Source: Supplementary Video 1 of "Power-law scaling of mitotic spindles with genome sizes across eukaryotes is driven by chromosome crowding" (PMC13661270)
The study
The authors ask how the size and shape of the mitotic spindle and metaphase plate relate to the amount of DNA a cell carries, using comparisons across species, human cells with altered ploidy, mechanical perturbations and a physical model.

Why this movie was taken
It compares human RPE1 cells (non-transformed retinal pigmented epithelium) and derivatives of different ploidy in interphase and mitosis. Four separately filmed cells are shown side by side, left to right: diploid (modal chromosome number 46, H2B-GFP); hypotetraploid adapted clone RPT1 (80, H2B-GFP); newly made mononuclear tetraploid with p53 knockdown (92, H2B-Dendra2); newly made mononuclear hypooctaploid (160, H2B-GFP). The new polyploids were made by drug treatment that also blocked centriole overduplication. Grey signal is the histone H2B tag, marking DNA; spindle and cell outline are not labelled. Lattice light sheet microscopy, 2 min interval, printed clock 0 to 190 min, scale bar 10 µm. The first, second and fourth segments are padded with duplicate final frames, so stillness there is artificial. Some panels are rotated crops; neighbouring nuclei may appear.

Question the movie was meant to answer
How do the nucleus and the mitotic chromosomes compare in size, shape and arrangement between cells of different ploidy?

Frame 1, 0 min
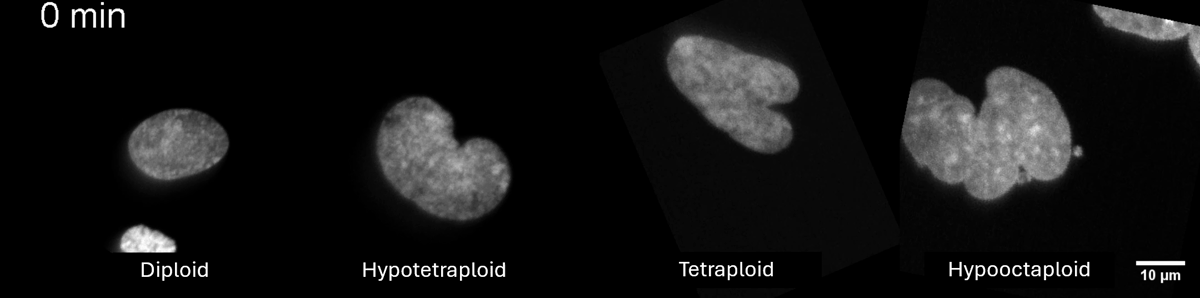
All four RPE1-lineage cells are in interphase: H2B, incorporated into nucleosomes, fills each smooth-edged nucleus diffusely, and no separate condensed chromosomes are resolved. They may be in G2, since the movie was made to follow mitosis, but the DNA label alone cannot show this.

Normally, the envelope and lamina enclose decondensed chromatin until mitotic entry, when chromosomes compact, the envelope breaks down, and spindle microtubules capture kinetochores and align the chromosomes into a metaphase plate before sister chromatids separate. The experiment asks how this apparatus accommodates 46, 80, 92 or about 160 chromosomes. Because centriole overduplication was blocked in making the new polyploids, their divisions should be less confounded by multipolar spindles; the unlabelled spindle must be inferred from chromosome arrangement.

Nuclear size broadly rises with DNA content, though projected area is not volume. The diploid nucleus is a compact oval about 21 µm long covering roughly 240 µm². The hypotetraploid is deeply indented (about 470 µm²), and the tetraploid, cleft into two lobes, is no larger (about 440 µm²) despite having more chromosomes, perhaps because it is thicker. The hypooctaploid spreads over at least 35 µm in several lobes (about 680 µm²), its outermost lobe meeting the edge of the segment. Lobing could reflect excess envelope, cytoskeletal forces or imperfect nuclear reassembly after the induced doubling. Bright hypooctaploid foci are probably compact heterochromatin, and the two small H2B-positive bodies at its margin, one in a cleft, may be micronuclei or blebs.

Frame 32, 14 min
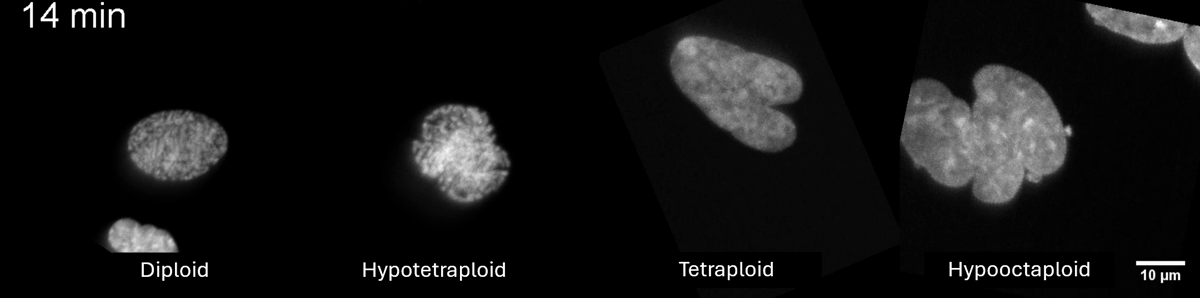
The diploid and hypotetraploid cells have entered prophase, which supports the earlier guess that they were in G2. Their chromatin resolves from a diffuse texture into fine threads as chromosomes compact, probably through condensin loading driven by CDK1. The diploid chromosomes still fill a smooth oval of unchanged size, so the nuclear envelope is probably intact.

The hypotetraploid nucleus is further along. It starts to fold and draw in by about 4 min, before threads become clear at about 8 min, and its projected width falls from roughly 28 to 20 µm. Cell rounding probably lets the flattened nucleus thicken, while dynein and microtubules may pull in the clefts; neither is labelled, and reduced area does not prove lost volume. By 14 min chromosome arms give it a ragged edge, suggesting that the envelope is breaking down or about to.

The tetraploid and hypooctaploid nuclei remain lobed and uncondensed. Separately filmed cells started at different stages, so this lag says nothing about ploidy.

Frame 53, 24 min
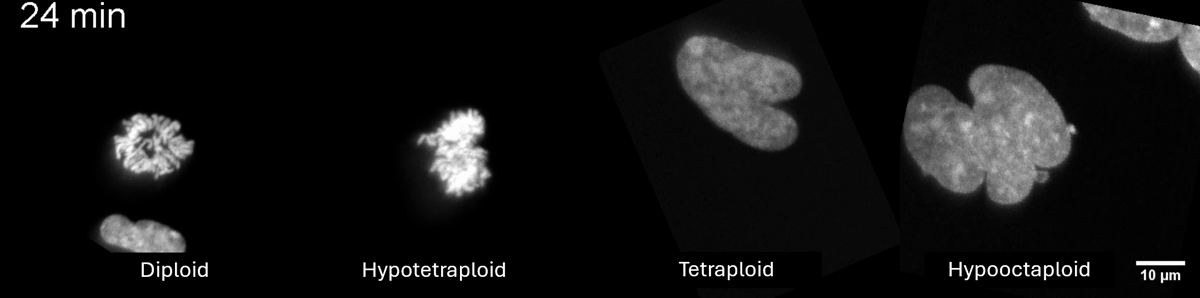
The diploid and hypotetraploid cells have passed from prophase into prometaphase, so spindle microtubules can now reach their chromosomes. The diploid chromosomes thicken within a smooth oval until 18 min. By 20 min that boundary is lost and arms protrude, placing envelope breakdown at about 18-20 min. The chromosomes then gather within 4 min into a rosette about 16 µm across, with arms pointing outward around a largely clear centre. In HeLa cells such a rosette forms as kinetochores attach laterally to the nascent spindle, dynein drawing them in while the chromokinesin Kid opposes it (PMC5832872). In U2OS cells, actomyosin on envelope remnants also squeezes chromosomes inward within minutes of breakdown (PMC6634967); either could act here. This ring is probably viewed near the spindle axis.

The hypotetraploid envelope probably broke down slightly earlier, by about 16 min. At 18-20 min its chromosomes part around a narrow clear slit that continues a notch already present in the nucleus, perhaps where the first spindle microtubules enter. The slit closes through a horseshoe with radiating arms at 22 min to a narrower, ragged band about 18-19 µm long, with at least one chromosome or arm still projecting. This suggests congression is under way, although spindle tilt could also narrow the projection.

The tetraploid and hypooctaploid nuclei remain uncondensed.

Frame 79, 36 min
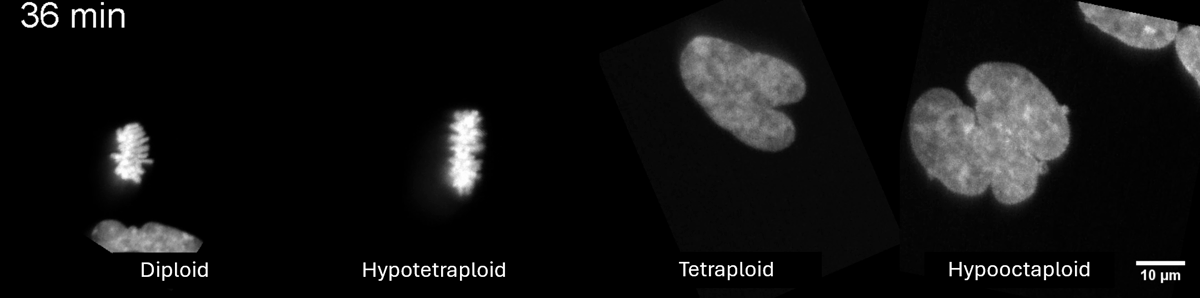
The diploid and hypotetraploid cells have brought their chromosomes into metaphase plates, now seen nearly edge-on. Kinetochore microtubules and chromokinesins probably drive this congression, and its symmetry fits a bipolar spindle. The diploid rosette partly fills and narrows by 28 min, then appears as a broad band at 30 min. So rapid a change suggests that the spindle also rotated, turning the plate from face-on to edge-on. The hypotetraploid band instead tightens steadily along a nearly constant axis, drawing in its stray arms by 34 min. Arms still jut from both plates, as expected when centromeres align but arms trail.

The ploidy comparison begins here: the plates are similarly thick (about 6-7 µm), but the hypotetraploid plate is longer, roughly 17-18 versus 13 µm. This suggests that extra chromosomes widen the plate, although depth is unseen. Neither cell has separated its sisters, so the spindle checkpoint may still be active.

The tetraploid and hypooctaploid nuclei remain uncondensed.

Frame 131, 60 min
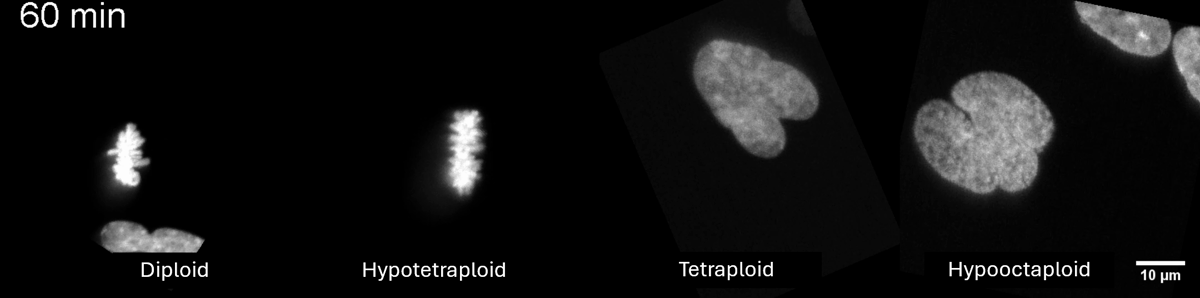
The hypooctaploid cell is probably entering prophase. Its nucleus draws in gradually from about 40 min, its projected span falling from roughly 33 to 29 µm. Between 54 and 60 min its chromatin changes from a blotchy, diffuse texture to a finely granular, thread-like one, and the bright foci largely fade into it, consistent with early condensin-driven compaction. As in the hypotetraploid, contraction precedes clear threads; cell rounding could thicken the nucleus without losing volume. The lobes persist and the edge stays smooth, so the envelope is probably intact. The small body at the cleft, still frilly at 54 min, is no longer visible at 60: a retracted bleb, or a micronucleus out of view.

The tetraploid nucleus reshapes its lobes but shows no clear condensation.

The diploid plate tightens until about 42 min, leaving a few protruding arms. It then freezes, as the hypotetraploid plate does from about 36 min; this is padding, so neither reveals metaphase duration or checkpoint arrest. The final plates, about 13 and 18 µm long, still support plate lengthening with ploidy.

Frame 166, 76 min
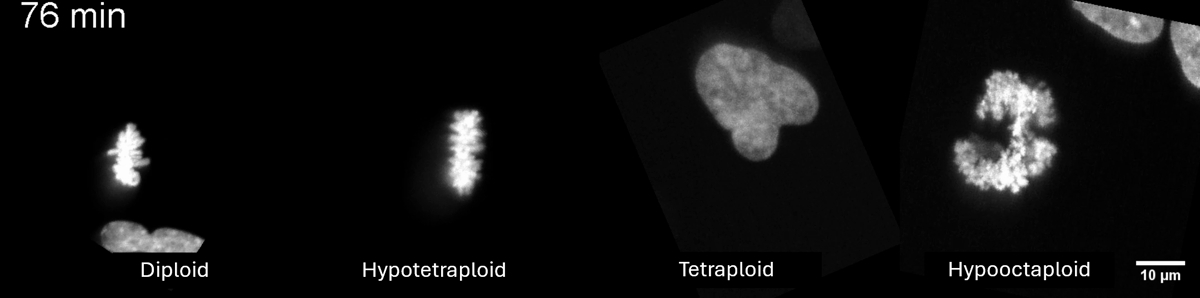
The hypooctaploid cell has gone from prophase into prometaphase, confirming the suspected entry. Its nucleus contracts fastest between about 64 and 70 min, narrowing from roughly 27 to 22 µm, while chromatin coarsens into clear threads by 70-72 min. As it contracts, the deepest cleft closes at its mouth and leaves a chromatin-poor hole within the outline from about 62-64 min, which deepens while the edge is still smooth. The lobed outline persists to 72 min but is ragged, with an arm protruding, at 74, so the envelope probably breaks down at about 72-74 min. As in the hypotetraploid, contraction precedes loss of the boundary, consistent with cell rounding and perhaps dynein pulling on the envelope.

By 76 min the chromosomes are thick, ragged-edged and joined in an open, curved mass about 26 µm long, against the diploid rosette's 16 µm. The pre-existing hole has widened into a large clear bay, and a second space has opened at another cleft, on either side of a narrow chromosome bridge. The inherited lobing therefore helps set where the larger gap lies; spindle microtubules, perhaps from a pole in each space, may then widen them. Bipolarity is not yet established.

The tetraploid nucleus only rounds its lobes, without clear threads.

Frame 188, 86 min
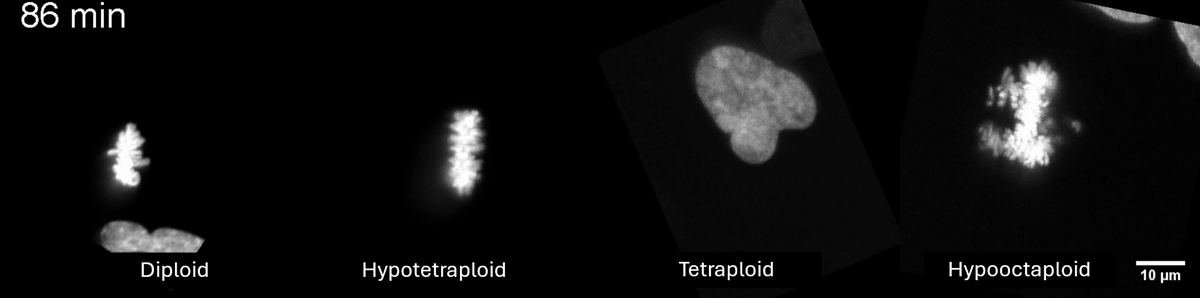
The hypooctaploid cell is congressing its chromosomes onto one equator, so a mostly bipolar spindle now looks likely. The bridge thins at 80 min and parts by about 82, leaving two parallel chromosome banks, about 18 µm long, on either side of a clear corridor. Dim chromatin still spans one end of the corridor, probably chromosomes at another depth, so the banks may be two sides of an incomplete ring rather than separate groups. Many arms lie across the corridor's axis, as expected if the spindle occupies it and chromokinesins push arms outward. This looks like the diploid rosette's counterpart seen from the side.

The gap resembles anaphase but is not: the banks rejoin. From 82 to 86 min chromosomes fill the middle and gather into a band perpendicular to the corridor, probably through kinetochore biorientation and motor-driven congression. The band is already about 21-22 µm long, pinched to roughly 5 µm at its waist but about twice as thick near its ends, where chromosomes still trail on one side. One lies isolated on the other side. Such stragglers are probably nearer the poles, as in a diploid RPE1 cell of the same study recovering from CENP-E inhibition, where outlying chromosomes lie near the labelled centrioles before joining the plate.

The tetraploid nucleus remains lobed and uncondensed.

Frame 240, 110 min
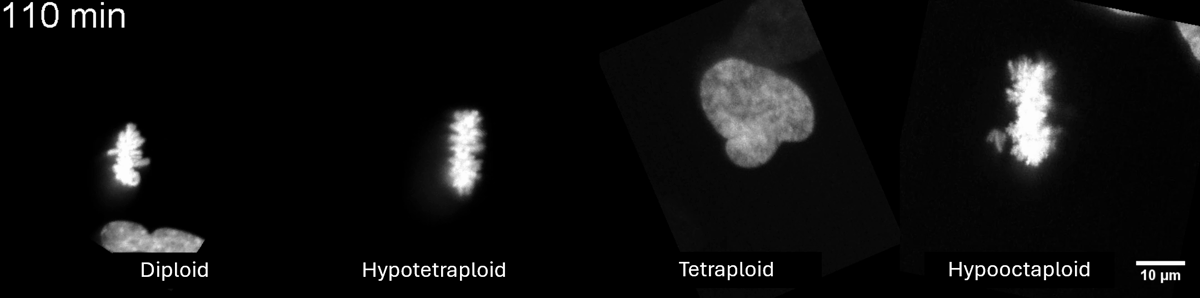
The hypooctaploid cell completes most of its congression quickly, so its spindle gathers about 160 chromosomes into one nearly straight metaphase plate. Most trailing chromosomes join between 86 and 90 min, and the lone one opposite is faint at 90 and gone by 92, having joined the plate or left view. A chevron-shaped chromosome or small group stays off the plate, perhaps lacking proper biorientation; unattached kinetochores would keep the checkpoint active. The last new image is at 92 min, then padding, so its fate is unknown.

Final plates measure about 13, 18 and 23 µm for 46, 80 and 160 chromosomes, and thickness, including arms, rises from about 5.5-6 to 6.5 and 8.6 µm. A disc of fixed thickness would reach roughly 25 µm for 160 chromosomes; one growing equally in all directions would reach only about 20 µm long and 8.3 µm thick. The hypooctaploid plate lies between these in length, but its thickening is about as large as uniform growth predicts. Chromosomes thus seem to be added both sideways and along the spindle axis; these are single cells with unseen depth and tilt.

The tetraploid nucleus slowly draws its small lobe inward, shortening from roughly 25 to 23 µm. This may precede prophase, but no clear threads have formed.

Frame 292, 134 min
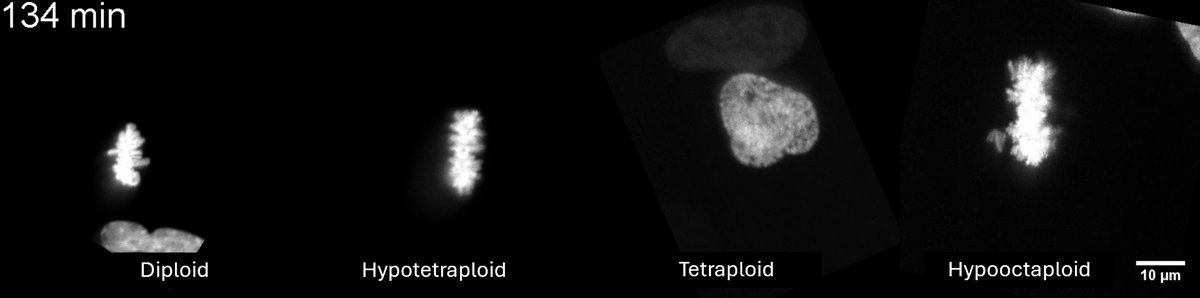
The tetraploid cell is now probably entering prophase, as its earlier lobe retraction hinted. Its small lobe sinks into the main nucleus from about 114 min, and the projected outline shrinks from roughly 23 × 22 to 20 × 19 µm. H2B brightens where this lobe joins the main body, suggesting that chromatin is stacking in depth as the nucleus thickens, probably with cell rounding, rather than being lost. A cleft between the other lobes deepens around 122-126 min and then shallows, so forces are still reshaping the envelope.

From about 126 min, chromatin changes from blotchy to granular, with dark gaps opening between the grains, consistent with early condensin-driven compaction. The largest gap could be a nucleolus or another chromatin-poor space. The boundary remains continuous, so the envelope is probably intact, and threads are only beginning to show. As in the hypotetraploid and hypooctaploid, contraction precedes clear condensation; the diploid showed no comparable shrinkage. The three padded plates are uninformative here.

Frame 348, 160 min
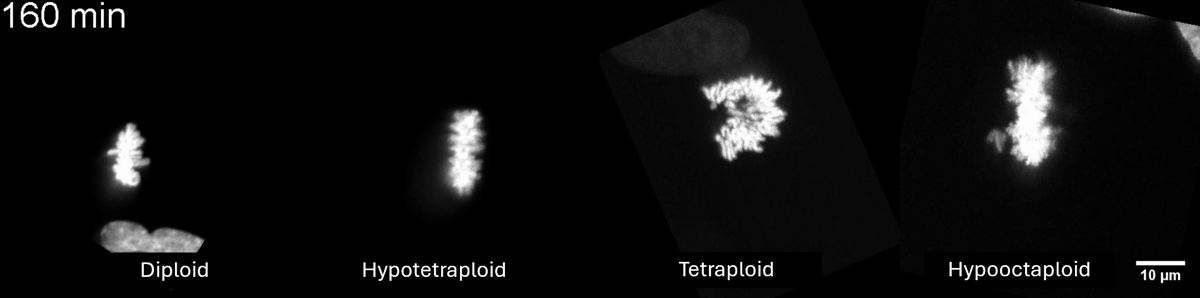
The tetraploid cell has passed from prophase into prometaphase, confirming the suspected entry. Chromatin resolves into threads by 142 min, as a cleft cuts into the nucleus where the retracted lobe had overlapped it. By 146 min the smooth boundary is gone and chromosome arms protrude, placing envelope breakdown at about 142-146 min.

The cleft becomes a chromosome-free bay, and the chromosomes pass from a horseshoe at 150 min to a nearly closed ring at 156, about 18 µm across, with arms radiating outward. Microtubules of the nascent spindle probably occupy the clear centre, perhaps growing from centrosomes lodged in the cleft, while chromokinesins push arms outward. The ring resembles the diploid rosette but is only slightly wider (18 versus 16 µm), although its stage and tilt may differ.

By 160 min chromosomes partly fill the centre while the side gap widens, suggesting congression, spindle tilt or both. No edge-on plate has formed, so the 92-chromosome plate cannot yet be compared.

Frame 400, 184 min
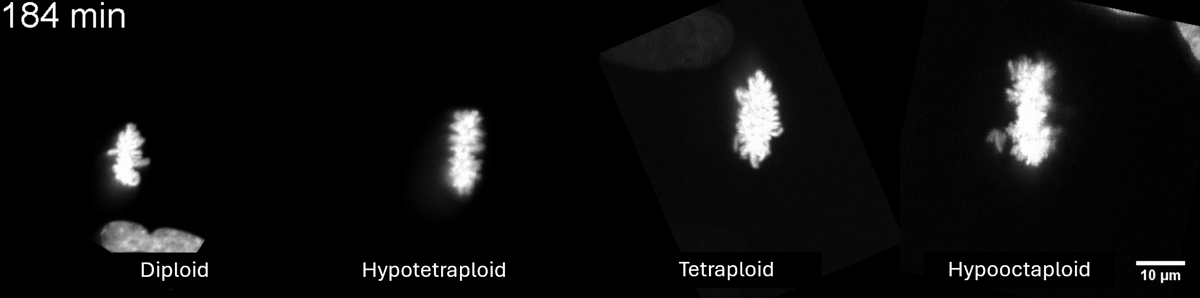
The tetraploid cell congresses its chromosomes into a metaphase plate, completing the ploidy series and supporting a bipolar spindle. Between 160 and 168 min chromosomes fill the ring's centre and side bay. A few remain outside on opposite sides, one curled with two parallel strands that may be sister chromatids or the two arms of a folded chromosome. Most join the mass or leave view by 176 min, probably through kinetochore biorientation and motor-driven congression. At 180-182 min a short body stands off one face again before blurring into it, so a chromosome or its arms may still be moving on and off the plate, or passing through the imaged depth.

The mass narrows fastest between 168 and 176 min, from about 16 to 11 µm including arms, then to about 10 by 184, while lengthening only from roughly 18-19 to 20 µm. Spindle rotation toward edge-on probably contributes, as in the diploid.

At about 20 µm, this 92-chromosome plate falls between the 80- and 160-chromosome plates. It is also still thicker (about 8 µm) than the 80-chromosome plate, but unfinished congression, protruding arms and residual tilt may exaggerate this. Sisters have not visibly separated; the other cells remain padded.

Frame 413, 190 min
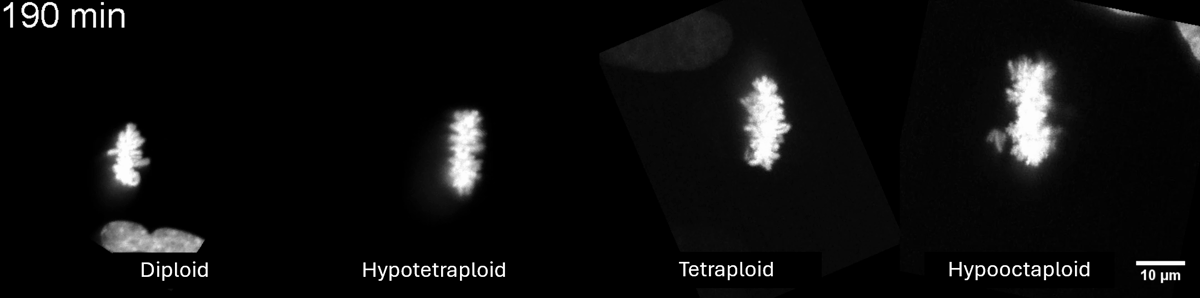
The tetraploid cell is refining its metaphase plate, as microtubule pulling and pushing forces probably keep centring its chromosomes on the equator. The dense core thins from about 8 to 7 µm, and arms stand out as a comb-like fringe on both faces. The plate also shifts about 1.5 µm sideways, perhaps through astral pulling on the spindle or a little residual tilt. A dimmer cluster still juts from one face, probably arms or chromosomes at another depth. Sisters remain together, so anaphase is not seen.

The plate now spans about 19-20 µm, and its earlier thickness was partly exaggerated, as suspected. Across 46, 80, 92 and 160 chromosomes, final plates measure roughly 13, 18, 19-20 and 23 µm in length and 5.5, 6.5, 7.3 and 8.6 µm in thickness. Length therefore rises about 1.7-fold and thickness about 1.4- to 1.6-fold for 3.5 times as many chromosomes, against 1.5-fold each for uniform growth. Higher-ploidy cells still form a single plate, but they thicken as well as widen it, lengthening somewhat more. These are single cells with unseen depth, the tetraploid plate is still thinning, and the other three panels are padded.

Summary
All four cells start in interphase, with decondensed H2B-marked chromatin inside smooth-edged nuclei. Each then condenses its chromosomes, loses its nuclear boundary and gathers its chromosomes onto one equator. The spindle is unlabelled, but this arrangement implies a bipolar array of microtubules capturing and biorienting kinetochores, while chromokinesins probably push the arms outward.

The hypotetraploid boundary is lost by about 16 min and the diploid's at 18-20; both form plates by 30-36 min. The diploid passes through a rosette that probably rotates to edge-on; the hypotetraploid briefly parts around a slit. The hypooctaploid nucleus contracts from about 40 min and breaks down at 72-74. Its chromosomes form two banks, then rejoin as a plate by 90-92 min with one small group unaligned. The tetraploid nucleus retracts a lobe, breaks down at 142-146 min, forms a ring by 156 and an edge-on plate from about 176, still thinning at 190. No cell is seen in anaphase. Start times reflect separate filming, and still plates in the other three are padding.

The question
The movie answers this partly. At 0 min, higher-ploidy nuclei are generally larger and more lobed: the diploid is a 21 µm oval of about 240 µm², whereas the hypooctaploid spans at least 35 µm and about 680 µm². The tetraploid (440 µm²) does not exceed the hypotetraploid (470 µm²) in projection.

In mitosis, every cell makes one main plate. Final lengths are about 13, 18, 19-20 and 23 µm for 46, 80, 92 and 160 chromosomes, and thicknesses, including arms, about 5.5, 6.5, 7.3 and 8.6 µm. From diploid to hypooctaploid, length grows about 1.7-fold and thickness about 1.4- to 1.6-fold. Uniform growth would give 1.5-fold each; sideways addition alone, 1.9-fold in length and none in thickness. Plates therefore both widen and thicken, lengthening somewhat more. H2B also includes arms: in a companion control movie the diploid plate is 14-15 µm long but its centromeres span only about 9 µm. That control also shows diploid plates varying by 1-2 µm, so single cells, unseen depth and tilt prevent a firm scaling law.

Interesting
First, the three polyploid nuclei contract before clear chromosome threads appear, while the diploid barely changes. Projected area falls by about a quarter in the hypotetraploid (0-8 min) and hypooctaploid (24-60 min), and about 15% in the tetraploid (112-130 min). Rounding may release extra flattening, or dynein may fold surplus envelope. The order is clear, its link to ploidy uncertain. Three-dimensional nuclear volumes with lamin and membrane markers, plus dynein or rounding inhibition in many cells, would test this.

Second, all three polyploid cells open a chromosome-free gap along a nuclear cleft. In the hypooctaploid a hole is sealed in from about 62-64 min, and in the tetraploid a cleft cuts in at 142; both precede boundary loss and then widen. The hypotetraploid slit (18-20 min) continues an earlier notch. Inherited shape thus probably helps place the gap, but whether centrosomes sit there and microtubules widen it is unseen. Imaging tubulin and centrosomes in lobed and round polyploid nuclei would separate these.

Third, breakdown to edge-on plate took about 30-40 min in the tetraploid but roughly 10-18 in the others, even the hypooctaploid, which kept an off-plate group. Congression time may depend on centrosome position rather than chromosome number; spindle tilt or cell variation could equally explain it. Timing many cells with kinetochore, Mad2 and centrosome markers, with p53 status matched, would test it.

